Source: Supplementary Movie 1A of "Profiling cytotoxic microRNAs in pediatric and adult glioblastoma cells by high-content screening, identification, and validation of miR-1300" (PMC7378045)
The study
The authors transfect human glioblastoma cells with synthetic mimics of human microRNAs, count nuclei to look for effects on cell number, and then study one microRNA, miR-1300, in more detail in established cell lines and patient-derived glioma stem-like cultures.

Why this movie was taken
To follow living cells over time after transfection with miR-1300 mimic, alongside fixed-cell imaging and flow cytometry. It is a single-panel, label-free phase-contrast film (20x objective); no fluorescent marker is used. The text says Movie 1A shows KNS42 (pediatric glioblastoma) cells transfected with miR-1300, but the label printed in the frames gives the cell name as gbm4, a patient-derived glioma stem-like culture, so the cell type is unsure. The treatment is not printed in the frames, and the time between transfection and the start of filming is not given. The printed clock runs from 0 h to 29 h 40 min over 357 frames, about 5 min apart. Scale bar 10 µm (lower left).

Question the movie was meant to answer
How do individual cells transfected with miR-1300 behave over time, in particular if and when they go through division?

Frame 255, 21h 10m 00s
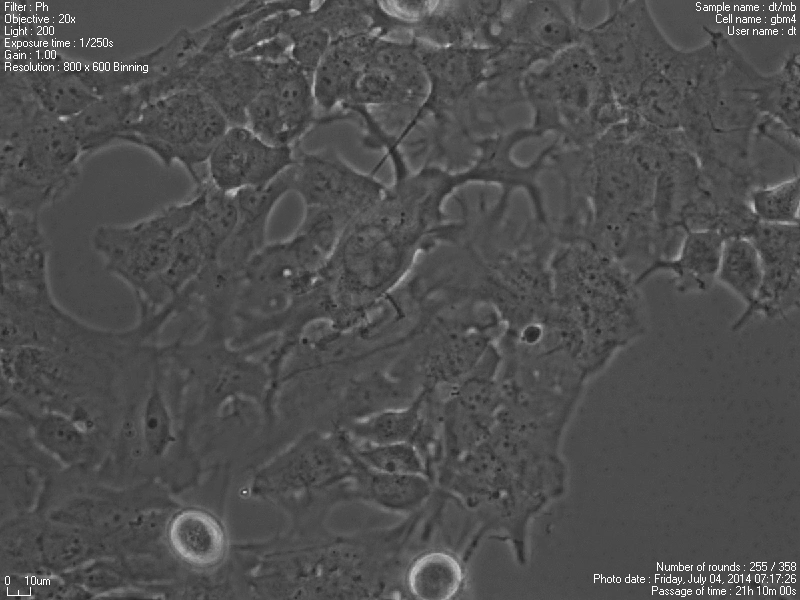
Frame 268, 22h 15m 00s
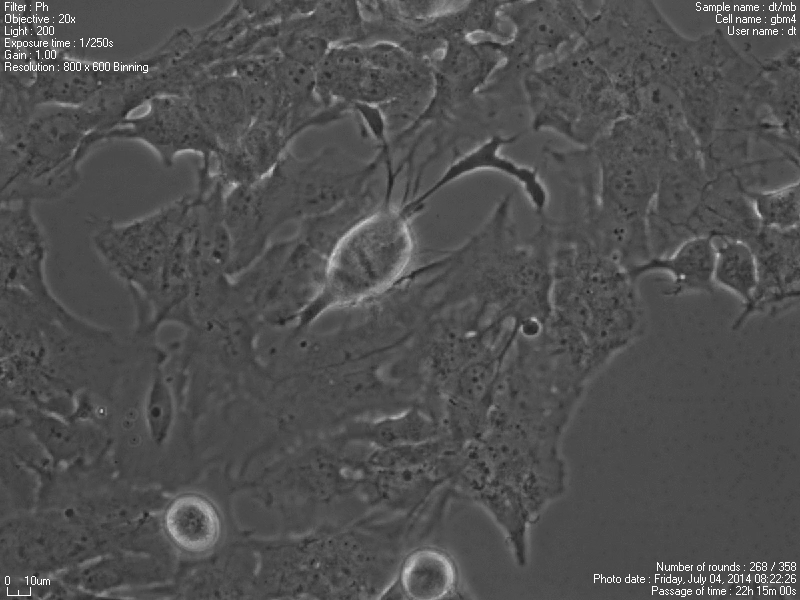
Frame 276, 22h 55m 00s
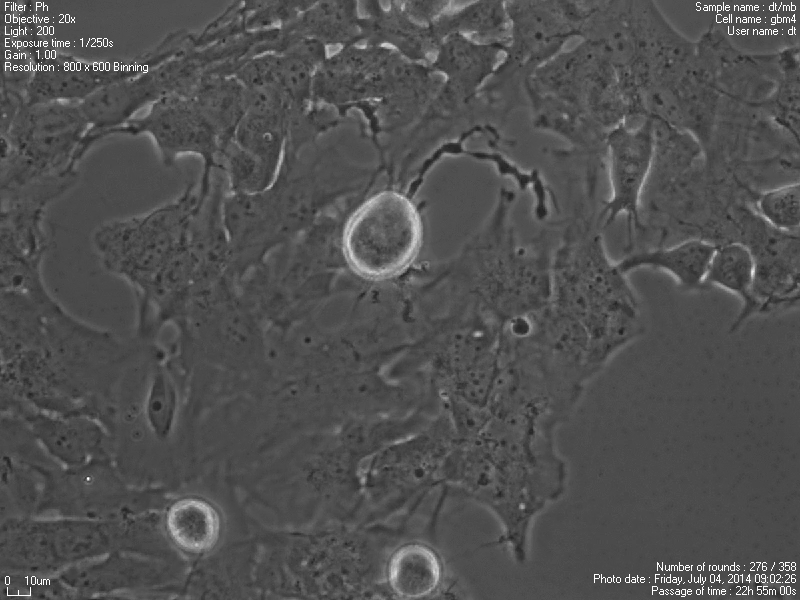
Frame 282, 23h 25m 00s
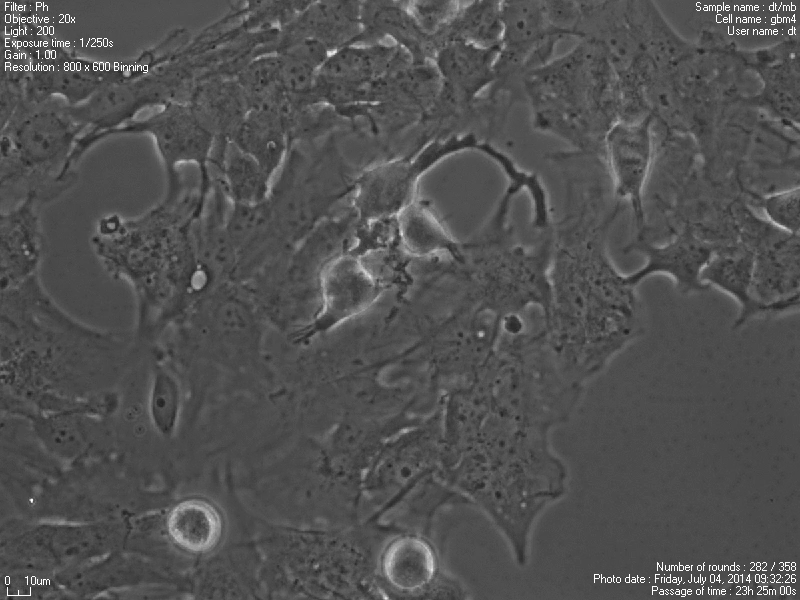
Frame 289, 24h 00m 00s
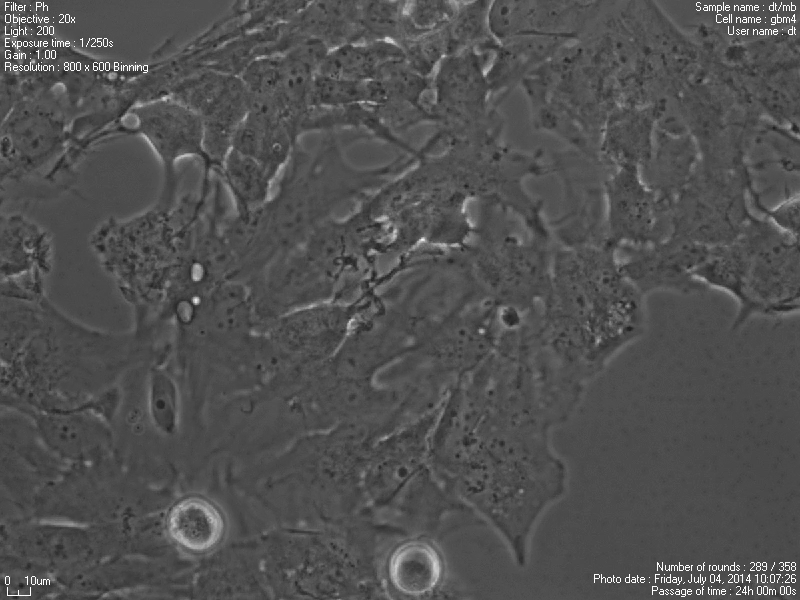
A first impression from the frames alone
A very large, probably polyploid cell loses its nuclear outline, rounds and cleaves into three bodies at once. Seen: the nuclear outline fades about 21h10-21h30, irregular dark bars follow, the cell becomes a large sphere by 22h50, and three bodies meet at a hub at 23h15-23h25 before respreading. Known: extra centrosomes can organise tripolar spindles and several furrow sites. Inference: a cell left polyploid by an earlier failed division has re-entered mitosis with little checkpoint delay and may produce unequal genomes. Nuclear number, ploidy and final separation are not resolved.

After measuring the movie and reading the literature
A giant tumour cell splits three ways
In a brain-tumour culture said to carry miR-1300, the largest dividing cell, whose nucleus had several parts, pinched into three bodies at once, as did 3 of the 19 divisions in the two films that could be scored clearly; whether the treatment causes this was not tested.

What was not tested comes first. The films have no label for DNA, centrosomes or membrane, and no control is identified; both print 'gbm4', at odds with the text. Ploidy, spindle poles, unequal genomes and any role of miR-1300 are therefore inference. Tracing this cell back also failed, so an earlier failed division was not seen.

The first reader's description holds. A large flat cell shows at least three adjoining nuclear outlines at frames 226-238. The outline is gone by 258, about 21h25. Several dark bars follow, then a bent band. The rounded cell has one closed outline at 279, three lobes at 280 and three similar bodies at a hub at 281. A bleb or neighbour does not explain that, and the films have no duplicated frames or jumps.

What follows is less tidy. The lower body stays apart. The upper and right bodies draw together; a bright arc lies between them at 297-306 and later no border can be seen. A brightness test did not settle whether they joined.

Three-way cleavage was seen in 3 of 19 clearly scored divisions, 2 of 11 in this film and 1 of 8 in Movie 1B; six more were unclear and the list is incomplete. In the other two cells, two lobes appear to merge again, and the 1B cell shows a three-armed dark figure.

The two three-way cells here are the largest of 12 measured, 71 and 66 px against 40-55 px. In Movie 1B the three-way cell, 57.9 px, barely exceeds a two-way cell, 57.4 px. Size thus favours polyploidy for the index cell but does not carry to all three. 'Little checkpoint delay' is not supported: the two three-way cells took 105-110 min from outline loss to cleavage, against 30-85 min for five others, about 110 for a sixth, and a seventh that stayed round at least 170.

The paper describes late cytokinesis failure in these films and counts cells with two or three or more nuclei (Figs 1, 2, 4, 5, 7). The passages I read do not mention three-way division. A bipolar neighbour does split, with a border still present at 295.

The nearest known work, PMC5355243, filmed binucleated cells dividing three ways, with chromosome counts, and incomplete multipolar divisions. Only the glioma setting is left as new.

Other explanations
1) One bipolar spindle plus a bleb or overlapping neighbour as third body: about 0.05. Against: one closed outline at 279 becomes three similar-sized lobes at 280, each with dark content, all respreading. 2) Tripolar mitosis without polyploidy, from extra centrosomes alone: about 0.15. For: no ploidy measure; the 1B cell is barely larger than a two-way cell. Against: index cell size and several nuclear outlines. 3) Two cells rounding together or fusing just before: about 0.04. Against: one boundary from 258 to 279. 4) Background tripolar mitosis of this tumour culture, unrelated to miR-1300 (a rival about cause, not about what is seen): about 0.45; both films carry the same labels and no control is identified. 5) Artefact of drift, focus or splicing: below 0.01.

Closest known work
Nearest: PMC5355243 (opened in passages): live imaging of asbestos-treated human cells; failed cytokinesis gives binucleated cells, one shown dividing three ways into daughters with unequal chromosome counts, and 'incomplete multipolar mitoses' are one origin of binucleated cells. Same: three-way division and its incomplete form. Differs: cell type, trigger, chromosomes were counted, and the origin was traced. Left as new here: only the setting, 3 of 19 clear divisions in glioma films said to carry miR-1300. PMC6721694 (opened in passages): heat-stressed cancer cells; polyploid cells from cytokinesis failure or fusion divide multipolar more often than bipolar. PMC13325660 (opened in passages): spontaneous, mostly tripolar mitosis in MCF10A at about 1-2%, progeny polyploid or variable. PMC4891019, PMC3208627 and PMC11287020 (not opened; search extracts): multipolar mitosis after cytokinesis regression or in tetraploid cells. The searches returned no glioblastoma or miR-1300/ECT2 film of tripolar division, but they match only titles and abstracts.

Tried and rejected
Origin in the earlier three-lobed cell of frames 139-152: that cell stays lower right, so it looks like a different cell. Tracing the index cell to frame 1: failed in the crowded layer. The automatic search for rounded cells missed the index cell through its shape filter; a radial halo fit was used instead. A brightness test for a border between upper and right bodies was uninformative. That all cytokinesis fails in this field: rejected; a bipolar neighbour splits at 260-262 and a border remains at 295. 'Little checkpoint delay': not supported. That every three-way cell is clearly giant: not supported in Movie 1B.

